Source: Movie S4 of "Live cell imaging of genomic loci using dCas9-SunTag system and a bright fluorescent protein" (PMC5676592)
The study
The authors combine nuclease-dead Cas9 carrying 24 GCN4 peptides (dCas9-SunTag) with a GCN4-binding antibody fragment (scFv) fused to sfGFP, mNeonGreen or three tandem mNeonGreens. They compare these three labels for imaging chosen genomic loci in living human HEK293T cells.

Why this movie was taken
It is one of three time series, one per fluorescent protein, made to follow telomeres over time. By file order this is the sfGFP version; no label in the frames confirms it. Cells were co-transfected with dCas9-SunTag, a telomere-targeting guide RNA and scFv-sfGFP. Green is the scFv-fused fluorescent protein, meant to gather where dCas9-SunTag binds telomere repeats; unbound protein can give a diffuse background. Single panel, one green channel, 17 frames of 512 by 512 pixels. The frame interval, total duration and scale are not given, and there is no printed clock or scale bar. Whether each frame is a single plane or a projection is not stated for this movie.

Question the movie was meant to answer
How do the labelled telomeres behave over time inside the nucleus of a living cell?

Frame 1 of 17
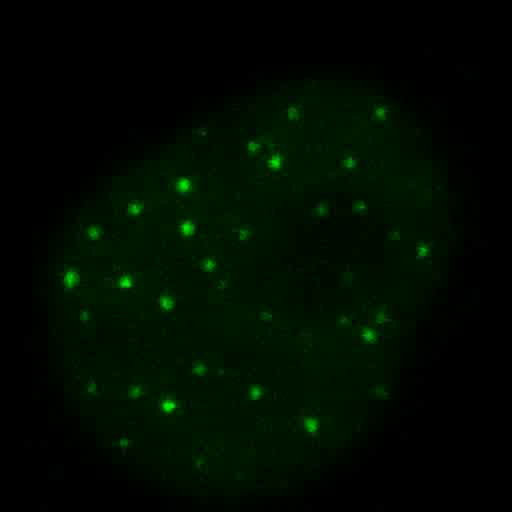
This is the nucleus of a living HEK293T cell, with its chromosome ends marked through their own sequence. Human telomeres are long runs of TTAGGG repeats capped by shelterin. A guide RNA directs many copies of nuclease-dead Cas9 along each array, and every copy carries 24 GCN4 peptides that recruit scFv-sfGFP (the label presumed here), so one telomere gathers enough fluorophore to stand out as a spot. Telomeres normally jiggle within a small territory, held back by the chromatin fibre and by contacts with the lamina or other nuclear structures; following the spots will test how confined they are.

The nucleus appears to be in interphase: roughly thirty telomeres lie scattered through an oval volume, with no condensed chromosome mass or metaphase plate. Unbound scFv-sfGFP faintly fills the nucleoplasm and is weaker in one telomere-poor region, probably a nucleolus, with several telomeres around it. HEK293T cells carry more than sixty chromosomes, hence well over a hundred ends, so many telomeres must be out of focus, clustered or too weakly labelled to see. Brightness varies widely between spots, which could reflect repeat length, Cas9 occupancy, merged telomeres or depth. A single frame says nothing yet about mobility.

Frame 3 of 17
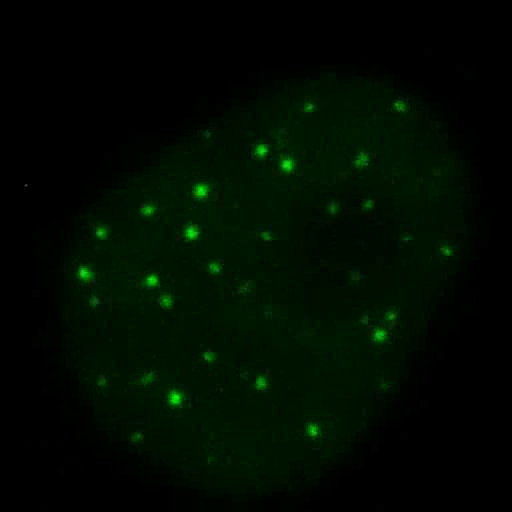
The nucleus keeps its overall chromosome layout while individual telomeres move locally. Nearly all the telomeres and the nuclear border shift toward the nucleolar side by frame 3. That shared component is whole-nucleus movement or stage drift, so only changes in spacing report deformation or chromatin motion.

In frame 3 telomeres beneath the upper border move inward while those in the lower half rise, so the nucleus narrows across its short axis by about 2%. Drift cannot do this; pressure on the envelope or a slight tilt could.

Local changes are larger. Two bright telomeres on the side away from the nucleolus move toward each other and close to little more than half their separation by frame 2, then hold that spacing in frame 3, while a weaker telomere between them and the nucleolus moves away from its brighter neighbour. The approaching pair stays resolved, so this is no fusion. Most neighbours keep their order, as expected if the chromatin fibre tethers each end, with thermal and ATP-dependent fluctuations probably driving the jiggle.

One telomere near the upper border brightens while some faint ones dim, more likely through depth changes than altered Cas9 binding. Three frames cannot yet establish confinement.

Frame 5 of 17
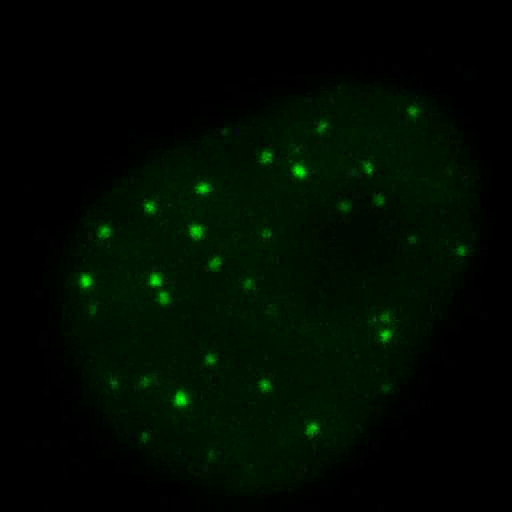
The nucleus is changing shape as well as moving, so part of the apparent telomere motion comes from the whole chromatin mass being strained. Telomeres around and beyond the presumed nucleolus travel outward toward the nucleolar rim, while those at the opposite end and along the lower border barely follow, so spacing between the two sides grows by about 3-4%. The upper border flattens inward, and the telomere beneath it drops inward too. The nuclear outline gets no longer; its long axis swings by several degrees while the telomeres turn only about one. Simple stage drift cannot do this; cytoskeletal forces on the envelope or some rotation or tilt are likelier.

Local motion adds to this. A weak telomere between the nucleolus and the bright group jumps toward the upper border in frame 4, further than its neighbours, then largely returns: the first sign of confinement, though only one excursion. The bright pair that approached earlier closes a little more yet stays resolved, while two bright telomeres near the upper border separate in frame 4 and hold.

A faint telomere by the nucleolus fades out, probably by leaving the focal plane.

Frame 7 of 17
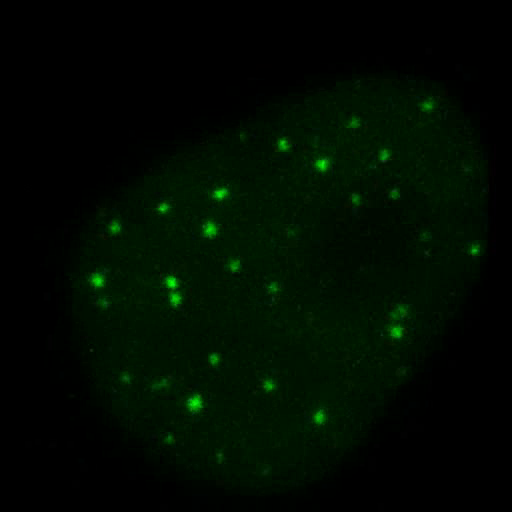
The nucleus is now moving more as a whole. Telomeres at the end away from the nucleolus, which lagged before, hardly move by frame 6 but then shift in frame 7 with most of the others toward the nucleolar side. Two telomeres in the lower interior still lag, and one beneath the upper border keeps moving inward, so deformation or internal shear continues, perhaps from cytoskeletal pull on the envelope.

Beyond that shared motion, one telomere near the upper border outruns its neighbours in both steps, nearing the telomere at the nuclear tip. It shows no return, so confinement is not general on this timescale, although local strain could carry it. The close bright pair turns its axis and remains resolved. Beside the nucleolus, a weak pair draws together until its signals nearly overlap; depth could mimic contact, so this does not show fusion.

Another weak telomere almost vanishes in frame 6, then partly returns, favouring focal movement over Cas9 loss.

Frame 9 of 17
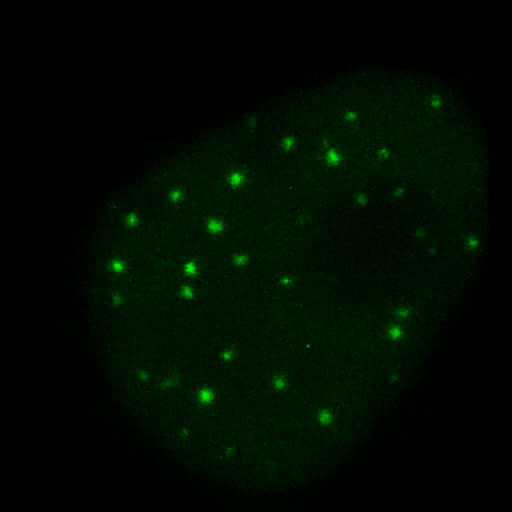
The nucleus is now shortening, mostly because its trailing end is catching up. In frame 8 the telomeres at the end away from the nucleolus swing inward, and the border there follows, while those around the nucleolus shift sideways and largely return in frame 9. Telomere spacing between the two sides falls by about 6% while the outline shortens by only about 2%, so the chromatin is being strained more than the envelope, or is tilting. This reverses the earlier stretch, as an elastic nucleus under changing cytoskeletal forces might do. Two interior telomeres lag in frame 8, so the strain is uneven.

Local motion also reverses. The close bright pair keeps its spacing in frame 8, then separates by roughly two-fifths in frame 9, showing that these telomeres were never fused. The upper-border telomere that had approached the one at the tip backs away, so that excursion did return. The weak pair beside the nucleolus resolves in frame 8, but only one member is clear in frame 9; the other may have overlapped it or left focus.

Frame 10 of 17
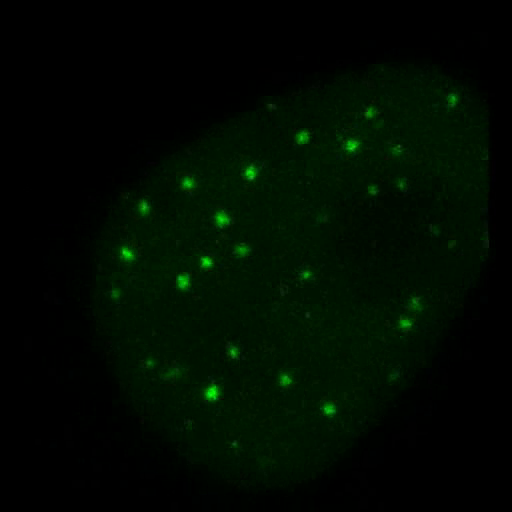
The nucleus resumes its shift toward the nucleolar side, but unevenly. Telomeres beneath the upper border travel about two to three times as far along that direction as most in the lower interior, so the chromatin is sheared or partly rotated rather than simply carried by drift. Cytoskeletal force on the envelope remains a plausible cause. The end-to-end shortening does not continue; spacing along the long axis widens slightly.

Local motion is strongest in the once-close bright pair, which separates by roughly another quarter. One member moves with the nucleus toward a weaker neighbour, cutting that gap by about a quarter, while the other slips slightly backward. Such different paths argue against a rigid link. Two weak telomeres between this group and the nucleolus travel as far as those beneath the upper border, leaving the bright group behind. Two telomeres beside the nucleolus draw closer because one lags, possibly through a local tether.

The telomere on the far nucleolar-side rim reaches the edge of the imaged field, so its loss is cropping, not Cas9 release.

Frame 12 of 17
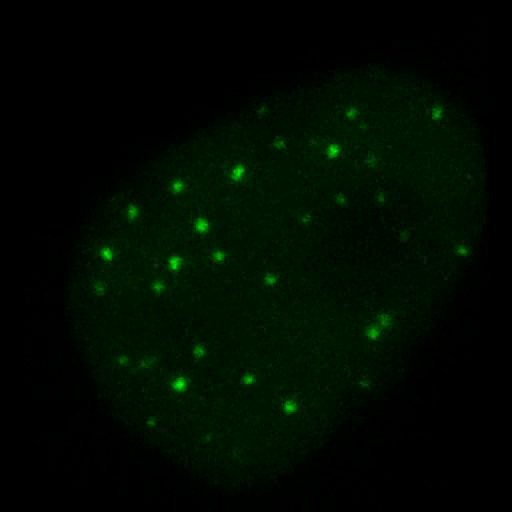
The nucleus now turns, narrows and then reverses its travel. In frame 11 telomeres beneath the upper border mostly still edge toward the nucleolar side while those in the lower interior go the opposite way. The nucleolar end dips as the far end rises, giving a rotation of about three degrees. At the same time telomere spacing across the short axis shrinks by about 7%, the strongest strain in one step so far; the outline narrows by about 3% and does not recover in frame 12. By frame 12 nearly all telomeres shift together away from the nucleolar side. Cytoskeletal torque, cell movement or partly stage drift could move the nucleus, and tilt could mimic some of the narrowing. The rim telomere returns to the field, confirming cropping.

Within that frame, the once-close bright pair separates slightly, then returns to near its frame 10 spacing with its axis turned; this excursion is too brief to establish tethering. One member loses about half its brightness while its partner changes little, probably by leaving focus.

Two telomeres at the upper nucleolar edge separate steadily, by roughly 40%. An upper-border telomere dims and nears one bright neighbour, then holds.

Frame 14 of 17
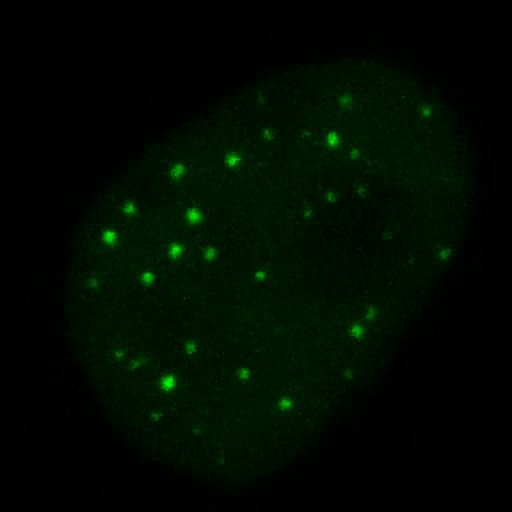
The telomeres draw together by about 5% between the far side and the nucleolar side and spread slightly in the crosswise direction, yet the nuclear outline hardly changes length or width. The chromatin therefore seems to be strained inside the envelope, or seen at a changing tilt, rather than squeezed with the whole nucleus. In frame 13 telomeres near the upper border move outward while several in the lower interior stay almost still, a slight turn back. In frame 14 the nucleolar end swings inward and down as the far end keeps rising, so the uneven rotation resumes. Telomeres along the upper nucleolar edge draw together by roughly 20-30%, so strain is concentrated there or local motion adds to it.

Away from the nucleolus, one bright telomere moves away from a neighbour, widening their gap by about a third, while closing on another on its inner side. The neighbour left behind brightens, probably by moving into focus. Beside the telomere near the lower nucleolar border, the weaker signal draws out into a streak in frame 13, then becomes compact again and sits farther from its partner. Two weak telomeres were resolved here until frame 8, so the streak is probably both of them partly overlapping, though movement during acquisition is possible.

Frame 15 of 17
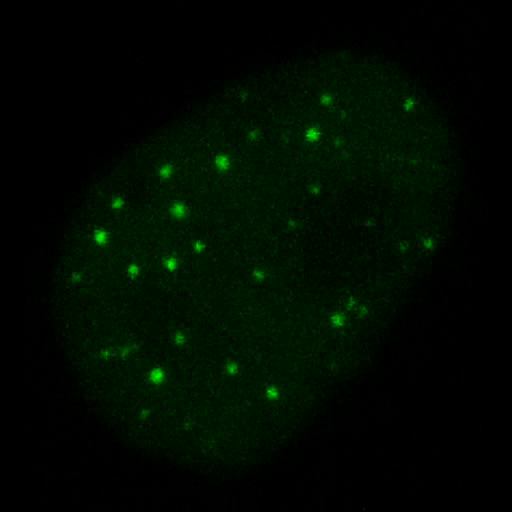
The nucleus is now carried mainly as a unit away from the nucleolar side, and its end-to-end shortening nearly stops: most telomeres shift together, and spacings between those at opposite ends change by only 1-2%. It does narrow by about 2% across its short axis, reaching its narrowest so far. Cell movement or stage drift could supply the shared shift.

Against that background, a few telomeres show clear local motion. One bright telomere in the group away from the nucleolus moves toward the lower border, roughly at right angles to the path of the telomere above it, widening their gap by about two-fifths while two other neighbours stay at similar distances. A weak telomere between that group and the nucleolus hardly moves, and another at the nucleolar edge separates from its partner by nearly half. Such differences between neighbours suggest local chromatin fluctuations or uneven tethering, though depth and internal strain could contribute. One weak telomere at the nucleolar edge is lost from view, probably by leaving focus.

Near the lower nucleolar border, the weaker signal now appears as two faint spots. They match the two weak telomeres resolved there until frame 8, which supports overlap as the cause of the frame 13 streak; a new telomere entering focus is less likely.

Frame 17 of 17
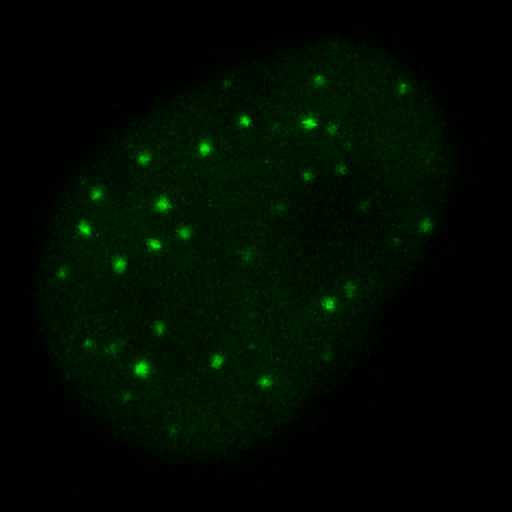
The nucleus re-extends as it turns partly back. In frame 16 telomeres away from the nucleolus move outward while those at the nucleolar end barely follow. In frame 17 nearly all shift toward the upper border, the nucleolar end furthest, continuing a reversal of the earlier rotation by about a degree. Long-axis spacing widens by about 4% and cross spacing by slightly less, so slight flattening or tilt is likelier than a simple squeeze being released.

In the group away from the nucleolus, the telomere that moved away from the one above it returns, closing their gap by nearly a quarter while holding its distance from another neighbour. This reversal fits tethering but is one excursion. The two faint spots near the lower nucleolar border merge into one, which could be overlap rather than fusion. Several telomeres brighten, one appears by the nucleolus and another fades, consistent with depth changes.

Overall, most telomeres keep their neighbourhoods, but their displacements relative to the nucleus and to their neighbours keep growing the further apart the compared frames are, without levelling off. Some excursions reverse, yet confinement is not shown on this timescale; uneven nuclear strain may hide it.

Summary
Many dCas9-SunTag complexes bind each TTAGGG repeat array and recruit scFv-GFP (presumably sfGFP), so individual telomeres stay traceable in this apparently interphase HEK293T nucleus. Timing is available only as frame number. From frames 1 to 10 the nucleus moves mainly toward its nucleolar side, by about a tenth of its length. Around frame 11 it turns a few degrees, and from frame 12 it travels back past its starting place. Its most lasting change is a narrowing: by frame 12 its short axis is about 8% smaller and stays so, reaching 10-11% in frame 15, while its length varies by only a few percent. Telomere spacing also shortens between the far and nucleolar sides (frames 8-9 and 13-14) and re-extends (frames 16-17), more than the outline does. Cytoskeletal force on the envelope could cause this, with tilt contributing; stage drift can explain only the shared shift.

Within that moving frame, local motion is uneven. A pair near the upper border more than doubles its separation and does not return. The bright pair away from the nucleolus closes to little more than a third of its spacing by frame 7, then reopens with its members rearranged. Appearances and losses of weak telomeres fit focal movement better than Cas9 exchange.

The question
Partly answered. Most traceable telomeres keep their broad neighbourhood across frames 1-17: about three-quarters of nearest-neighbour relations survive, and no fusion is established. They share whole-nucleus translation, rotation and strain, with differing local motion added. Some excursions reverse, as in frames 4-5 and 15-17; others persist, as the upper-border pair shows. Once the shared motion is removed, mean squared displacement still grows almost in proportion to the number of frames elapsed, with no plateau over eight frames, so confinement is not shown. In other work with 0.25 s frames, HEK293T telomeres moved subdiffusively, with an exponent near 0.5 (PMC6225728). The steeper growth here may reflect longer intervals or uneven nuclear strain rather than free diffusion. Diffusion rates and confinement radii cannot be obtained without time, length and depth information, and this is one nucleus.

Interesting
1. The bright pair exchanges order along the long axis: its connecting line turns by roughly 120° between frames 1 and 17, while the nucleus turns only several degrees. The telomeres pass side by side and stay resolved throughout, and swapped identities would require far larger steps, so confidence in the exchange is fairly high. Whether they also differ in depth is unknown. Fast 3D tracking with two-colour subtelomeric labels would test it.

2. The upper-border pair separates about 2.3-fold by frame 14 and stays apart, while one member closes about two-thirds of its distance to a telomere nearer the nucleolus. In a lower-half trio, spacings stay within about 20%. Chromatin may shear locally, or lamina tethering may vary. High confidence in the difference, low in its cause. Lamin A loss turns telomere motion from subdiffusive to normal in mouse fibroblasts (PMC4560783), so co-imaging lamin and histone, with lamin A/C depletion or actin disruption, would test it.

3. Two weak interior telomeres shift toward the nucleolus relative to the bright group, one by frame 10 and the other until about frame 14, when it comes close to a telomere at the nucleolar edge. This could reflect perinucleolar association or parallax from a rolling nucleus. Low confidence, since the second is briefly lost in frame 6. 3D tracking with a nucleolar marker would distinguish these.

